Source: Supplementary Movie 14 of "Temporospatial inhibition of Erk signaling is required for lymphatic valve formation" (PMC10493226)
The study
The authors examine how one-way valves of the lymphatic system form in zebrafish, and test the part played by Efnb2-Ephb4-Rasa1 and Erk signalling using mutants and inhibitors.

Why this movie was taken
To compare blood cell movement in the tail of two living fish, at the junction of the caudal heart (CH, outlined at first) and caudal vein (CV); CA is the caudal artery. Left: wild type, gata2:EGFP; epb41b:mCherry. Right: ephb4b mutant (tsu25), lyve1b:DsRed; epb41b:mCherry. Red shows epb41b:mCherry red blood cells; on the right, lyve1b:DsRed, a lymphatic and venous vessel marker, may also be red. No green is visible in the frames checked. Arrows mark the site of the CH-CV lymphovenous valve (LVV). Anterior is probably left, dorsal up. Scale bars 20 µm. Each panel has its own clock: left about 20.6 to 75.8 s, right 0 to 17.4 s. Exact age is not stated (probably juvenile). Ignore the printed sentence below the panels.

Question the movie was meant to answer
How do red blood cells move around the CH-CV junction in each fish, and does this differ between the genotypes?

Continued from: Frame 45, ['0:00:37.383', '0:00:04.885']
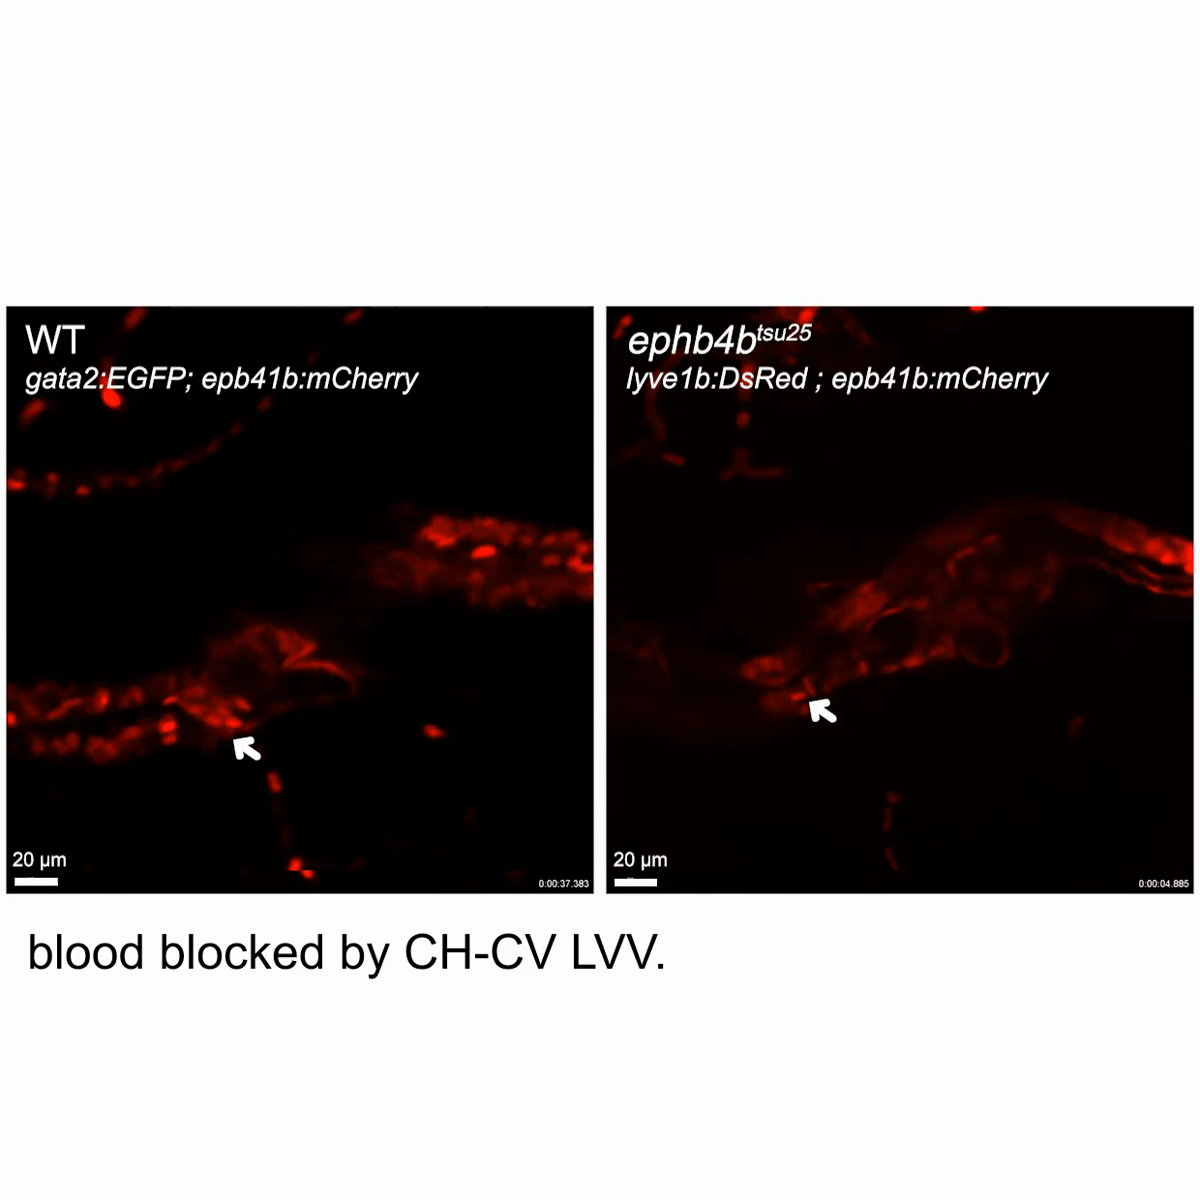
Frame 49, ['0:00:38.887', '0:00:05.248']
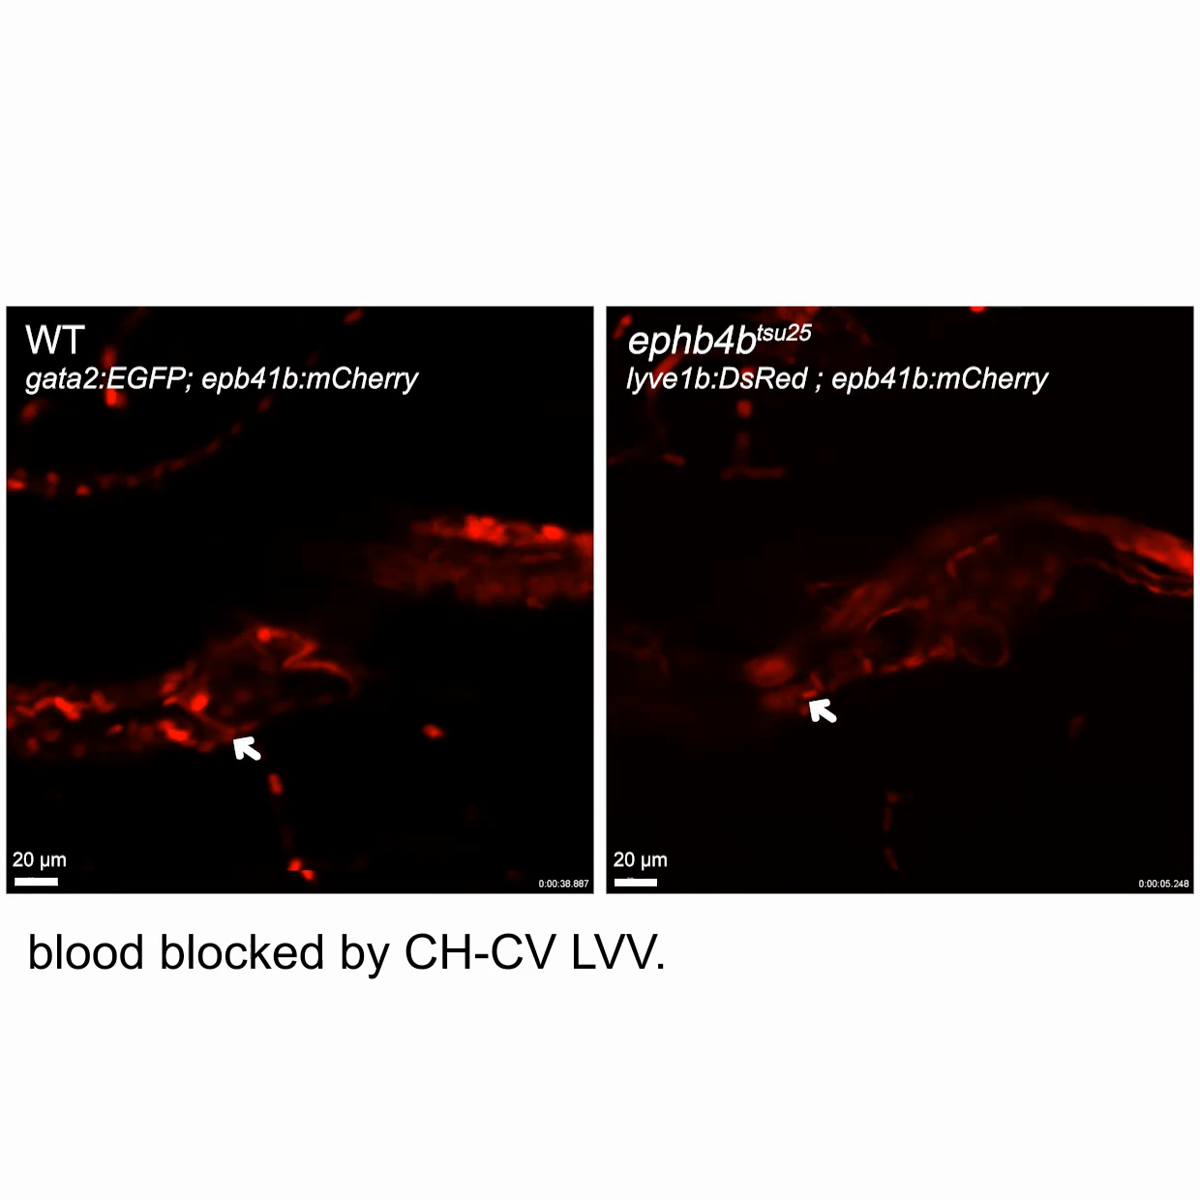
The wild-type mouth appears to discharge: red blood cells on the chamber face slide to the arrow end of the line and vanish, leaving one rounded cell behind. Over about 1.5 s the epb41b:mCherry ovals move along the line toward the arrow. A signal then shows just beyond the line's end, and an oval cell lies in the vein beside it in the next frame, so a cell has probably passed round the end of a leaflet, though frames about 0.4 s apart leave the match uncertain. The oblique line is again exposed in the same place, which favours a lasting fold. A spot is back on the dorsal edge of the curved streaks, where cells seem to be caught repeatedly.

In the mutant, only about 0.4 s passes, yet the two cells at the arrow and the rod-shaped cell ahead of them all step roughly 2 to 4 µm inward together. Their shared step suggests that one pressure pulse pushes the whole file into the chamber. The wall structures beside them do not shift, so this is not the chamber sliding past the cells.

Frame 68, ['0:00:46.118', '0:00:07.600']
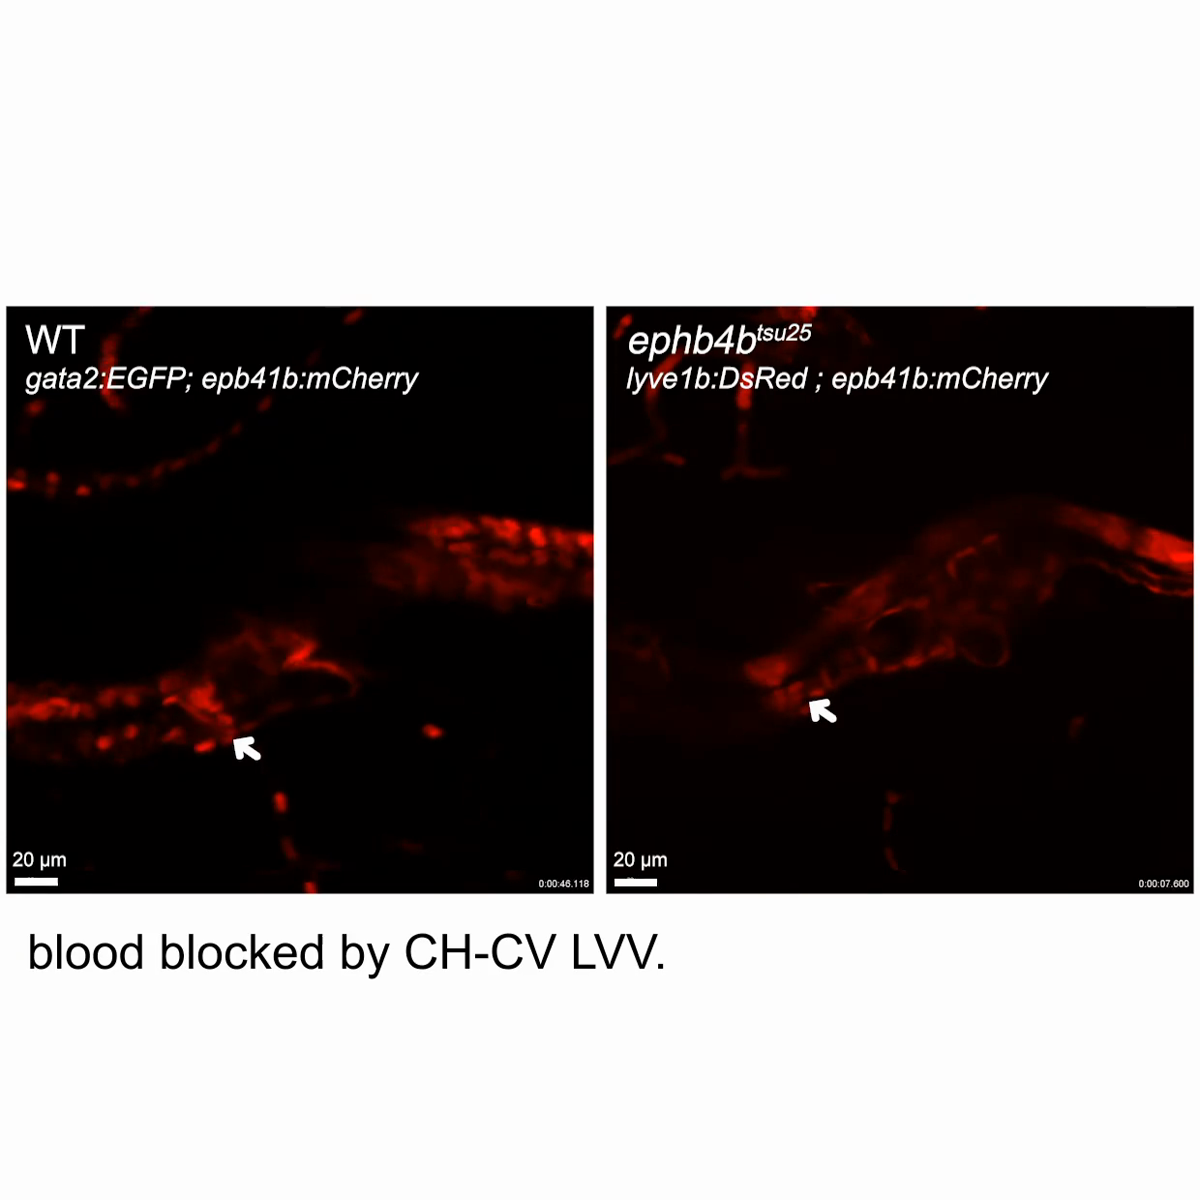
The wild-type valve keeps the two streams apart through a long quiet phase and then receives a new load from inside. For about 5 s the oblique line stays put while epb41b:mCherry cells crowd its venous side, peaking near 41.5 s, and one rounded cell rests behind it without moving. A line that keeps its place while cells come and go is more likely a leaflet or wall fold than a stretched cell, and this crowd does not push past it. In the last 2 s or so, several cells inside the chamber approach the line, pass its middle and pack in an oblique band against its inner face down to the arrow. These cells come from the chamber, so their arrival is delivery to the outlet rather than a leak. The chamber behind the curved streaks stays dark.

In the mutant, over about 2.4 s, the two cells that were at the arrow creep about 3 to 5 µm farther in, and the rod-shaped cell about 2 µm. A further pair of cells comes up at the venous end of the junction. The brightening along the dorsal edge lies in the neighbouring vessel. Red blood cells are therefore entering the mutant chamber past the valve site, slowly and in file.

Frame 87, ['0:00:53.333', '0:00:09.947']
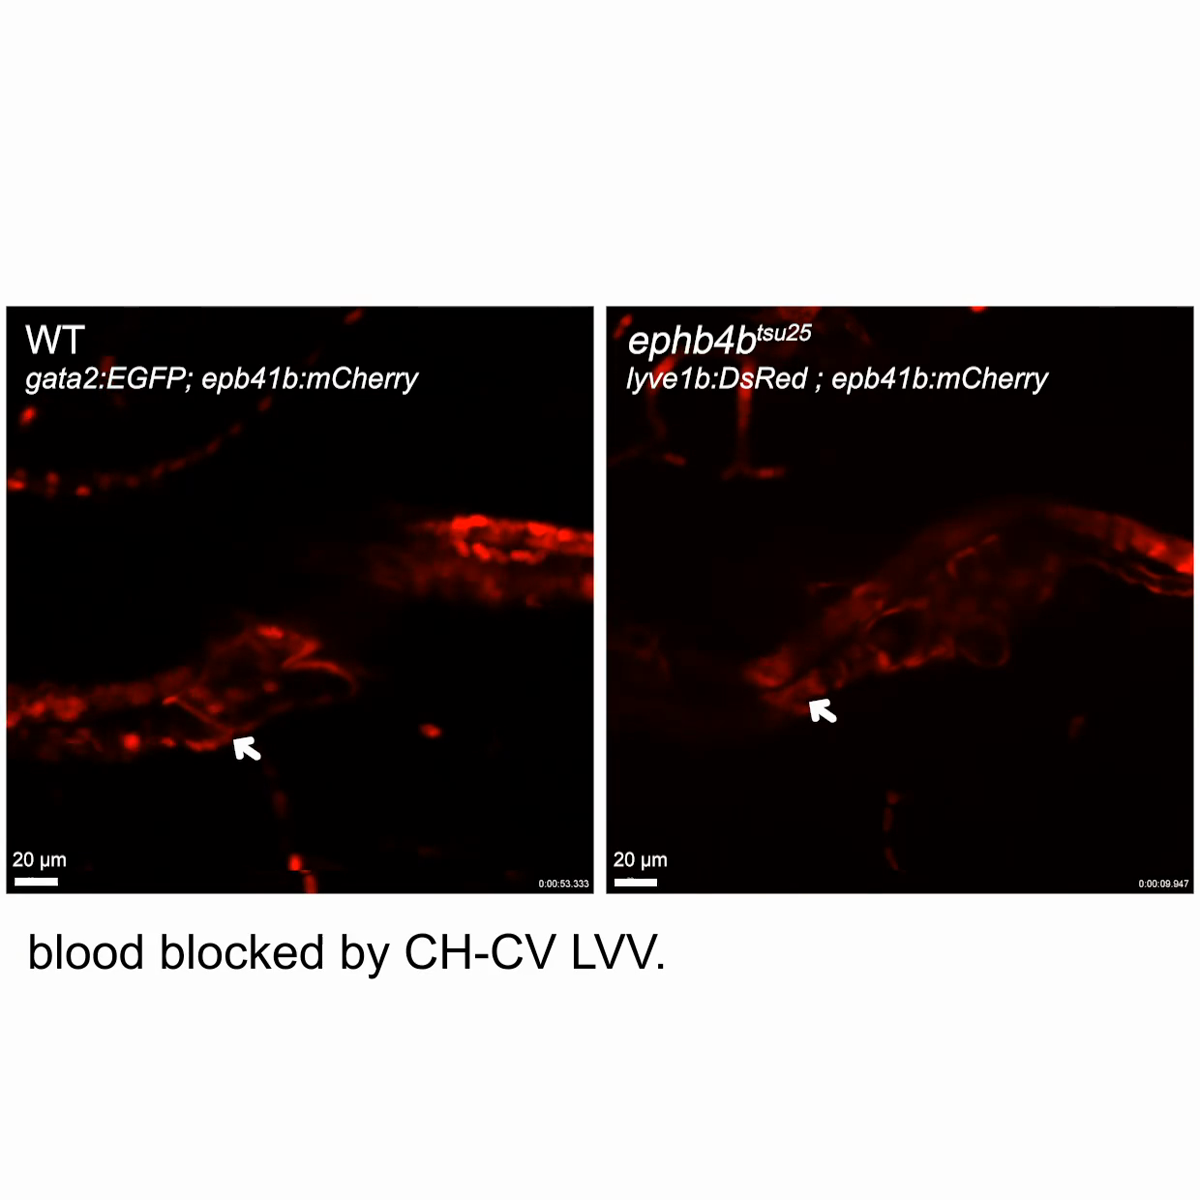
The wild-type chamber goes through two more fill-and-empty cycles at its outlet, with blood arriving from inside each time. Over about 7 s, the mouth first clears to its lowest level, at about 47.5 s, while epb41b:mCherry cells crowd the venous side of the line without replacing it. A single cell then drifts from the chamber to the line and is gone by the next second. More cells gather behind the line into a dense cluster, peaking at about 50.7 s; the cluster slides to the arrow end, and the mouth is clear again by 53 s. Late in this emptying, the venous side brightens beside the arrow, which fits outflow, perhaps driven by chamber contraction, though single crossings are not resolved. Near the end, another cell leaves the tip of the curved streaks toward the valve, so that fold probably borders the passage by which blood enters this compartment.

In the mutant, over about 2.3 s, the file makes its largest advance so far. The two cells from the arrow move about 9 µm deeper, the rod-shaped cell about 5 µm, and one of the next pair about 7 µm as it passes the arrow. Red blood cells are thus entering through the valve site.

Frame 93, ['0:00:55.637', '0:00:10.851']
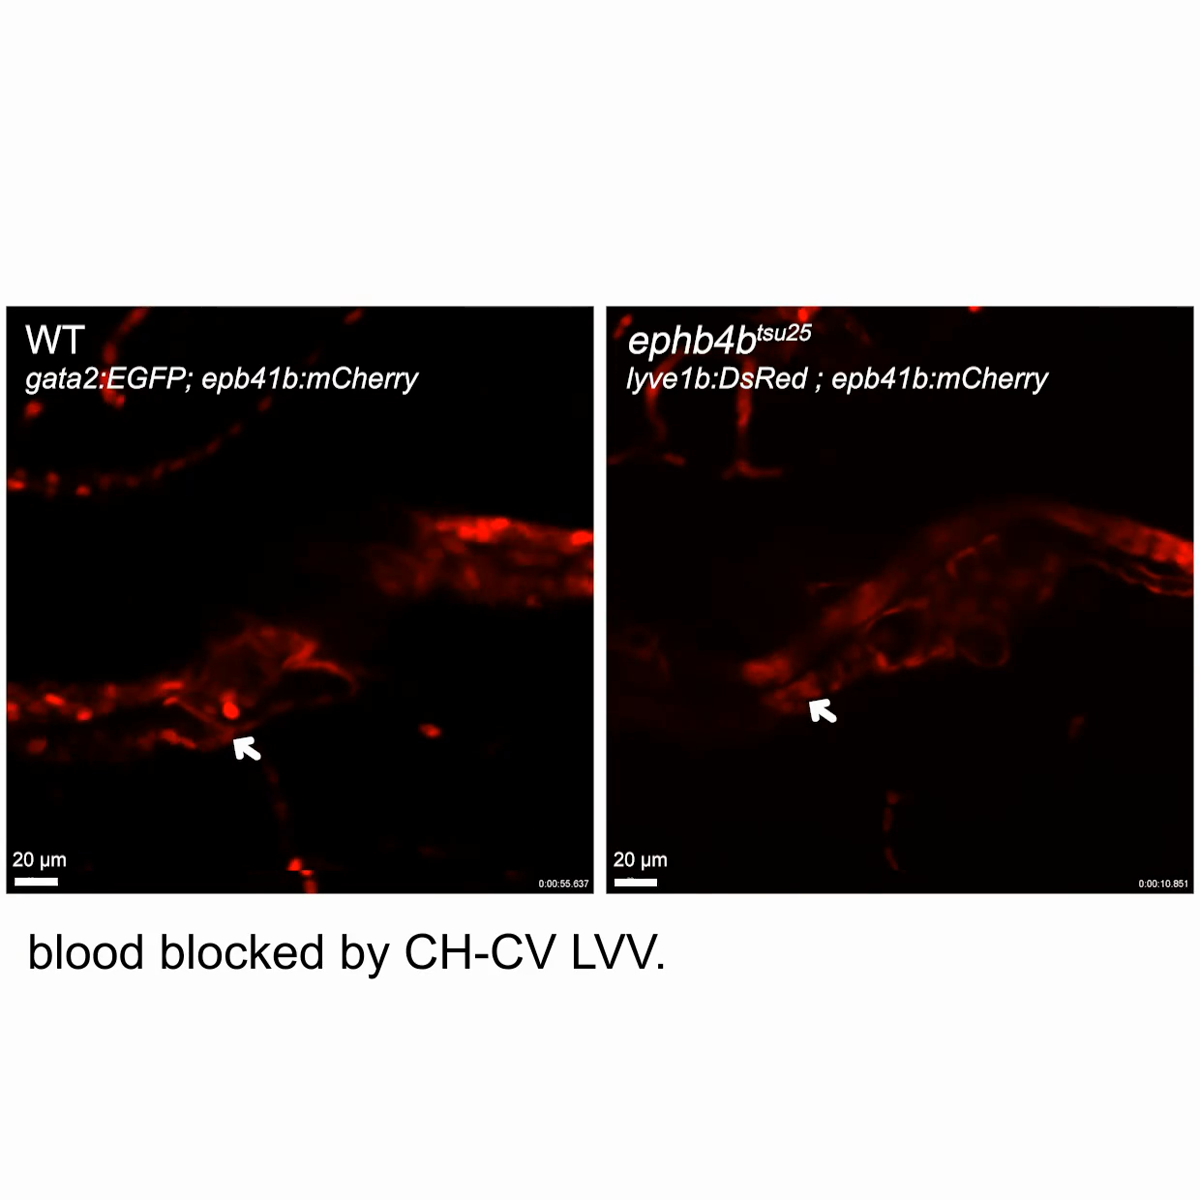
One wild-type red blood cell can be followed clearly down the chamber, and it moves outward, the direction the chamber should empty. A small epb41b:mCherry spot that came from the curved streaks drifts toward the valve, covering roughly 20 µm in 2.3 s and brightening as it nears the oblique line. It slows there and has not crossed. Slow outflow inside the chamber probably carries it toward a closed or nearly closed fold. Cells resting at the mouth are therefore best read as blood on its way out, not blood that has leaked in. Meanwhile a faster signal appears behind the line's anterior end, stretches along its chamber face toward the arrow and vanishes within about a second; it may have left through the outlet or gone out of the plane. The row in the vein stays separate, and the chamber behind the streaks stays dark.

In the mutant, over about 0.9 s, the whole file inside the chamber slips back by 1 or 2 µm. The same cells move together again, so a brief pressure reversal, perhaps the chamber squeezing, probably pushes them toward the vein without expelling them. The dorsal band that changes belongs to the neighbouring vessel.

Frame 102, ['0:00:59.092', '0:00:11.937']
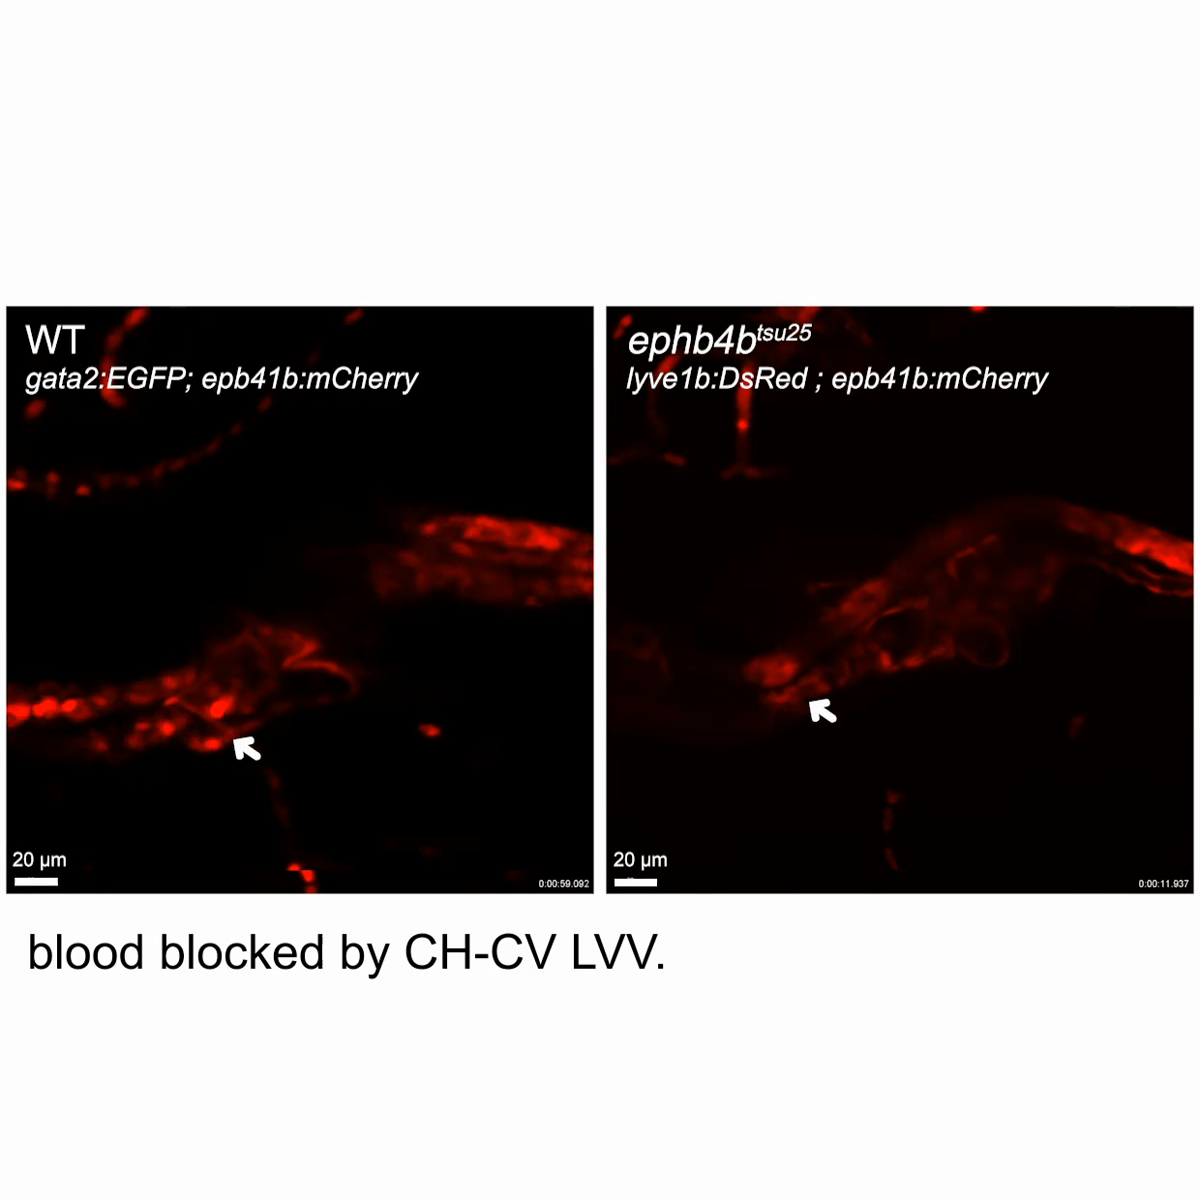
The wild-type valve now seems to stay shut from both sides: the red blood cell that drifted outward has stopped at the oblique line, and venous cells then pile up opposite it. Over about 3.5 s, the epb41b:mCherry signal at the mouth slides slightly along the line, merges with a neighbouring cell and then stands still, without clearly crossing. In the last second or so, separate cells gather in the vein beside the arrow, with the line still visible between the two groups. Venous pressure probably matches or exceeds chamber pressure, so the fold stays closed and the cells wait for a stronger contraction, though they could instead be stuck to the wall. Nothing is seen entering from the vein, and the chamber behind the curved streaks stays dark.

In the mutant, over about 1.1 s, the file recovers its lost ground and moves on: the cells that entered past the arrow advance about 3 to 5 µm and the rod-shaped cell about 2 µm. The forward steps are larger than the backward one, so the net movement is into the chamber. A valve that closed against venous pressure would have prevented that.

